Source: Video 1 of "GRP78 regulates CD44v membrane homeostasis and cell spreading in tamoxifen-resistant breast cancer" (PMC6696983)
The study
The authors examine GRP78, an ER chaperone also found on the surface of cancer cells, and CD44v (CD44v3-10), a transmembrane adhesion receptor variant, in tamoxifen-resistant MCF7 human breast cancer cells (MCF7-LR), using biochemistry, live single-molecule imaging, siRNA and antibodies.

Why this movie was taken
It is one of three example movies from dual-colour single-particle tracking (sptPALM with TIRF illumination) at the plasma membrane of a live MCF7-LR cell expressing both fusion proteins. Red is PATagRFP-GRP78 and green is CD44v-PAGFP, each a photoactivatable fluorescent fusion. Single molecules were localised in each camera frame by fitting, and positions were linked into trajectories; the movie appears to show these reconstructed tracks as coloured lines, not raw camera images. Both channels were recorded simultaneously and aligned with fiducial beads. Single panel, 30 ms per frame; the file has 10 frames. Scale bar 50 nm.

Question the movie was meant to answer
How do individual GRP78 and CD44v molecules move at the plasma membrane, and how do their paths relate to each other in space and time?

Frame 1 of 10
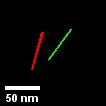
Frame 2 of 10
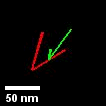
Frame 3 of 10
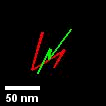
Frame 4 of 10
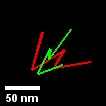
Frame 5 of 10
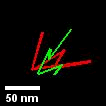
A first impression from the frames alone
CD44v repeats GRP78's zigzag two frames (about 60 ms) later, as a smaller copy in the same place. Seen in frames: the five GRP78 steps drawn in frames 1-5 (about 55, 54, 28, 51 and 84 nm) are repeated in order by the CD44v steps in frames 3-7 (about 40, 37, 18, 31 and 49 nm). Each pair agrees in heading to roughly 15 degrees: a steep stroke, a slanted return, a short reversal, a long sideways stroke and a long return. My reading of the vertices gives a position correlation of about 0.98 over six matched points. After one shrink factor and one offset, the misfit is only about 5 nm per axis or less. The notes recorded that CD44v revisits places GRP78 had been, but missed that the whole shape is repeated. This weakens their view that independent localisation errors of 16-25 nm could explain both tracks, because independent errors would not reproduce five successive steps. GRP78 reverses at almost every step, so a two-frame copy also produces similarity at zero delay; the 0.6 same-frame correlation may be a by-product. Inference: a protein retracing another's random path 60 ms later is physically hard to explain. More likely both tracks record the same motion on clocks two frames apart, for example each track drawn from its own first localisation or the two cameras starting out of step. The real coupling would then be much tighter than the movie suggests, through a complex, a shared membrane patch, stage motion, or one emitter leaking into both channels. Caveats: the lag was chosen after seeing the data, only five steps match, and the fifth CD44v end and the GRP78 return point are partly hidden under older track.

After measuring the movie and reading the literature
Brief look-alike zigzag is probably chance
In one of three movies, five steps of the green protein's drawn path look like a smaller copy of the red protein's path two frames earlier, but the two-frame copying stops at the next step and is missing from the other two movies, so chance is the likeliest reading, though a timing slip in this one clip cannot be excluded.

What could not be tested comes first: the movies carry no frame stamps, no unselected pairs and no single-label controls, so the cause stays inferred.

Seen, in 1 of 3 movies. GRP78 (red) and CD44v (green) are drawn one step per 30 ms. Recovered corners confirm that CD44v's steps in frames 3-7 repeat GRP78's steps in frames 1-5: headings within 14 degrees, 0.58 times the size, about 3 nm residual per axis, r 0.975. Random confined zigzags fit this well about 3 times in 100,000 after scanning windows and lags, or 7 in 10,000 with turned, mirrored or reversed copies.

The proposed cause, the same motion on clocks two frames apart, meets failed predictions. The copy should continue: 0 of the next 3 steps follow (headings off by 58, 96 and 142 degrees), and no path the pixels allow brings the three corners nearer than 22, 9 and 17 nm. It should recur: in 0 of 2 companion movies does it appear. Their step correlation peaks at zero delay (0.30 and 0.44, against 0.14 and 0.08 at two frames), although a planted five-step copy would beat the observed maximum in 100% and 91% of trials. Tracks there enter at different frames, so those movies use a common clock, and Methods describe simultaneous imaging. Shared motion should also be full size, not 0.58. Leakage or stage shake should be simultaneous.

Three measurements lean the other way. The in-clip odds of chance are small. The most favourable shared-motion model, with only 3 nm error for CD44v, reaches this fit more often than chance does, about 0.05% at a fixed lag. And CD44v pauses at step 8; with one extra frame of delay there, the last corner fits to about 4 nm or better, while the one before still misses by 20 nm. That is 1 of 2 real tests; a random track scores one such hit at some lag in 22% of cases, but so low a mean error in 1%.

I therefore put chance at about 60% and a timing slip confined to this clip at about 22%; a general camera offset or true retracing is unlikely.

The paper plots this pair in Fig 3G with position-error discs comparable to the steps and claims co-diffusion; I found no lag analysis. Reviewers asked for tracking controls and raised ER contacts; no new tracking was done. Weak to moderate same-time co-motion in 2 of 2 companion pairs (permutation p 0.002 and 0.0002) agrees with the authors and with receptor pairs (PMC3661486), but all pairs were selected as examples.

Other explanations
(1) Timing slip in this clip only (each track drawn from its own start, or a blink or gap frame), both tracks sharing motion: about 22%. For: small in-clip odds of chance; linking allowed for blinking; lag-3 partial recovery after the CD44v pause. Against: vertex 9 misses by about 20 nm; shrink 0.58 where shared motion gives 1 (r >= 0.975 with slope under 0.65 in at most 0.015% of runs); in V2 green runs three frames before red and in V3 other tracks enter midway, so those two movies use a common clock. Not tested for V1. (2) Cameras offset by two frames throughout: about 4%. Against: V2 and V3 peak at lag 0 and Methods say simultaneous, if all clips share one camera set-up. (3) One emitter leaking into both channels: about 2%; should be simultaneous and unshrunk; same-frame distances are 15-49 nm; single-label controls are not available. (4) Stage or membrane-patch motion: about 2%; predicts lag 0 and equal size. (5) CD44v truly retracing GRP78 after 60 ms: about 3%; 0 of 2 other movies. (6) Other or unknown processing: about 7%. Vertex-reading error is excluded as the cause by independent extraction and jitter.

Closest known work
Nearest opened: PMC6696983 (source), the same pair, same-time co-diffusion, no lag reported. PMC3661486 (passages opened): sustained correlated motion of EGFR dimers in multi-colour tracking, the ordinary synchronous form; no delayed copy in passages read. PMC7548125 (passages opened): CD44-spectrin picket fence alters mobility of bystander molecules; no lagged retracing in passages read. PMC10356854 (not opened; opening seen): dual-colour tracking of membrane-protein dimerisation. What is left as new: only an unexplained five-step likeness in one clip. Searches for delayed path-following or camera-offset artefacts showed nothing relevant among listed results, which is weak evidence of absence.

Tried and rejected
First extractor had a bug and a second run returned nothing; both discarded. Line-crossing or hidden-vertex error as the cause: rejected. Zigzag alone as a typical cause of r 0.975: rejected, null 95th percentile about 0.81, so any coincidence is a rare one. V2 and V3 position correlations (0.73-0.96 over the lags tested) reflect slow joint drift, so steps were used. V2 and V3 vertices inside knots are approximate. V1 same-frame step correlation 0.51 (p 0.03) may be a zigzag by-product and is not used. CD44v tail against every GRP78 window: best r 0.85 at lag 5, four points, not meaningful. Lag-3 continuation was tried after the first draft and partly fits; kept as evidence against my reading.

